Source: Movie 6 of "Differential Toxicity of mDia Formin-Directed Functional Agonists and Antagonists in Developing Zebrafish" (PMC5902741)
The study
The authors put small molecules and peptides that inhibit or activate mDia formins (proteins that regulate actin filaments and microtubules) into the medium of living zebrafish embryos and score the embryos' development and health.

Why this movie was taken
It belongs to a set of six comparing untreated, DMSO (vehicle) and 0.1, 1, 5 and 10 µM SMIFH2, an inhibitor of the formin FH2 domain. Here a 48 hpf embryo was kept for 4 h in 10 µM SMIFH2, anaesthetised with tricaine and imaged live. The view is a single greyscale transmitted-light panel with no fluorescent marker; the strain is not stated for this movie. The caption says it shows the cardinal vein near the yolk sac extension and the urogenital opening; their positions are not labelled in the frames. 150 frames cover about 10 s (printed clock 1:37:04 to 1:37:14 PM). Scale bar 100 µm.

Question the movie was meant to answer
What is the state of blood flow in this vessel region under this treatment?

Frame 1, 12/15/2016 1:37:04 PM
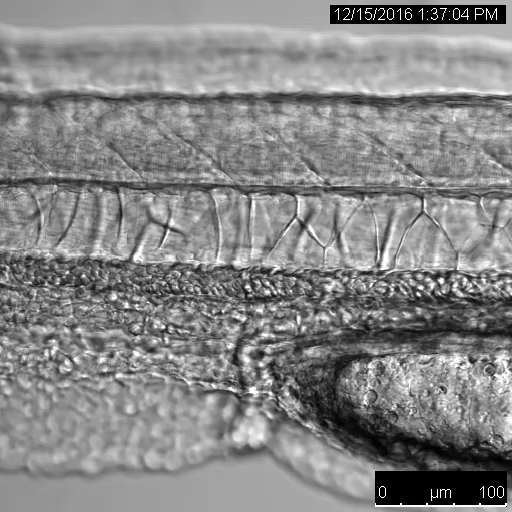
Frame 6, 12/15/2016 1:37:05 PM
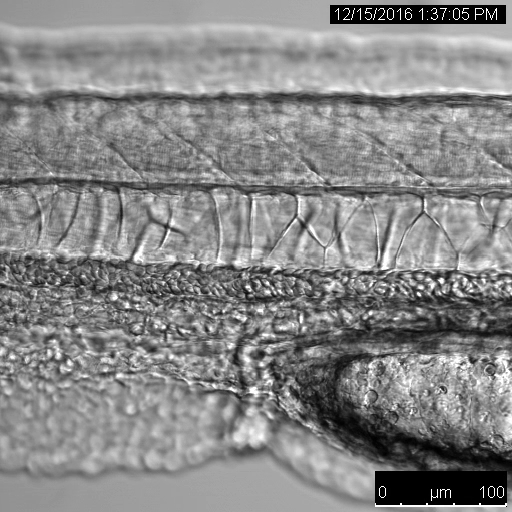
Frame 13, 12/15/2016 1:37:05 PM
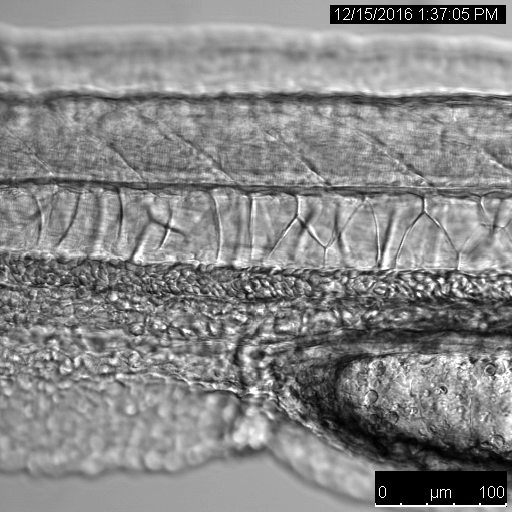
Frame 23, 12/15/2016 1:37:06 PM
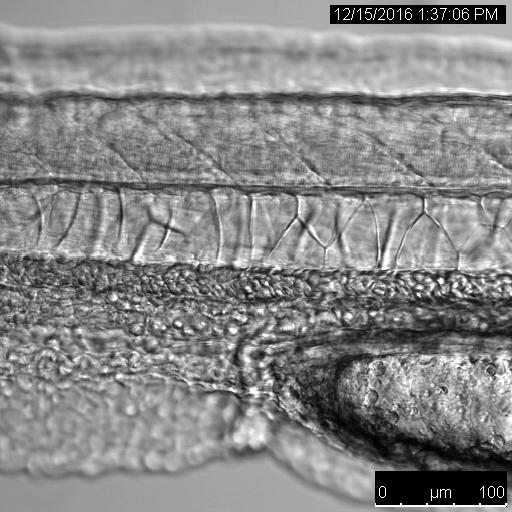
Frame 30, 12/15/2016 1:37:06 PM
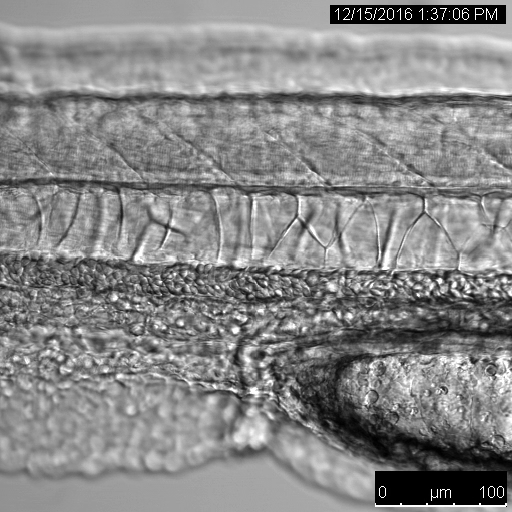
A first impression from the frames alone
Nearly stalled aortic erythrocytes form an ordered herringbone pointing tailward, stronger on the ventral side. The frames show elongated cells slanted in a repeated pattern from the first frame. The pattern persists while the column rocks and creeps. The notes measured the centre moving 12-13 µm and cells near the walls roughly half that. Inference: crowded, flattened nucleated erythrocytes may align collectively under slow oscillating shear, like a dense granular or liquid-crystal material. The dorsal-ventral asymmetry is not explained by simple symmetric tube shear. It could come from settling, a flatter ventral wall, or optical sectioning. I know of no standard description of this state in the embryonic aorta, but have not been able to search for one.

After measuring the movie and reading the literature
Slanted blood cells point along the flow
In one fish embryo whose blood flow had almost stopped, the red cells in the main artery lean in a V that points downstream; a fainter lean that follows the direction of flow is seen in some flowing embryos, so ordinary flow friction is the likely cause rather than a new kind of order.

Limits come first. This is one embryo at 10 uM and effectively one snapshot, because the cells creep only about 12 um in 10 s. Three-dimensional cell angle, crowding and a second way of slowing the heart could not be tested.

The herringbone itself is seen. Near the dorsal wall of the aorta the moving texture leans '/', in the ventral part it leans '\', giving a V with its apex towards the tail: +0.27 in 14 of 15 blocks positive, -0.45 in 15 of 15 negative. Those bands were picked after seeing the profile. With whole half-lumens the ventral limb stays strong (-0.36, CI -0.42 to -0.28), but the dorsal limb is marginal (+0.10, CI 0.00 to 0.22). The tailmost quarter is weak. Rocking at 73 beats per minute agrees with the paper's graph.

The claimed ventral excess is not established. Static tissue leans the same way, and removing an offset of 0.05 to 0.1 leaves no significant difference.

Ordinary tube shear predicts a downstream-pointing V, reversed where flow reverses. The cleanest test is the slow-flowing 5 uM embryo: slant follows local shear in 5 of 5 aortic segments (r 0.85-0.96) and, with opposite flow, in 2 of 2 vein segments (r 0.40 and 0.95). Over all five other movies, the contrast has the downstream sign in 5 of 5 aortae, one of them not clear of zero, and is reversed in 5 of 5 veins. Three are mirrored or inverted on the camera, so a fixed illumination bias cannot be the whole cause.

Several measurements go against a simple story. A true V with both limbs significant is present in only 2 of 5 other aortae and 2 of 5 veins; the 0.1 uM aorta leans one way throughout. The 10 uM vein does not reverse. In the 10 uM aorta slant follows shear in 4 of 5 segments, but disagrees in the fifth (r -0.47), and the apex lies dorsal to the speed peak in several. Older packing carried along, or an optical offset, could account for this.

So shear alignment is the best reading, inferred rather than proved. Contrast here is 0.46, against 0.03 to 0.20 elsewhere. Finer texture hints at crowding, which is untested. A liquid-crystal-like state is not shown.

All figures, the supplement and the text passages read mention no cell orientation. The nearest paper opened, PMC10885929, ties red-cell orientation to shear but treats low-shear cells as random. What is left as new is strong order near arrest in one embryo. My limited searches found no such report in the embryonic aorta.

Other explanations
(1) Illumination or focus as whole cause: about 8%. For: '\' bias of static texture in movie 6, no vein reversal there, uniform lean in movie 3. Against: one bias cannot give opposite limbs in one vessel nor artery-vein reversal in 5 of 5 movies. It remains the leading explanation of the dorsal-ventral asymmetry and of the displaced apex. (2) Settling or a flatter ventral wall as cause of asymmetry: not needed, not excluded. Tricaine was used to lay fish sagittally for scoring, so gravity probably lies along the optical axis (inference). (3) Packing inherited from earlier, faster flow and slowly carried: about 35% as a contributor, overlapping with shear alignment; 12 um in 10 s cannot separate retained from maintained order. The -0.47 segment fits this better than present shear does. (4) Liquid-crystal-like or granular collective order: about 8%; no order-density relation, threshold or defects could be measured. (5) Rolling-shutter skew: about 1%; motion is about 0.1 px/frame.

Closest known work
Nearest opened: PMC10885929, which reviews and models red-cell orientation in tube shear. Same: local shear sets orientation. Differs: human deformable cells, no embryo; tank-treading cells align near the flow direction at high shear, and low-shear cells are treated as random. Left as new: marked order at about 45 deg near arrest, in one embryo. PMC5054008 (opened): zebrafish caudal plexus model with elliptical cells, no chevron in passages read. PMC9251365 (opened): zebrafish red-cell speeds and wall shear, no cell orientation in passages read. Not opened, search results only: PMC8767062 (single red cells in shear), PMC7229003 and PMC5869621 (platelets and rods in shear), PMC8121067 (SMIFH2 also inhibits myosins).

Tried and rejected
A check timed out. A check took the vein for the aorta in movies 2 and 4; those rows are discarded and redone in checks. A check vein slants are distorted by straightening; a check is used. Lags in movies 1-4 have low correlation (0.09-0.25) and may be aliased; only sign is used, and it agrees with anatomy. Rejected: beat-locked change in angle. Not supported: robust ventral excess. Withdrawn from the first version: the implication of a V in all five other aortae; only 2 of 5 have both limbs. Not possible here: 3D cell angles, matched crowding, slowing the heart by another method, a second 10 uM embryo.

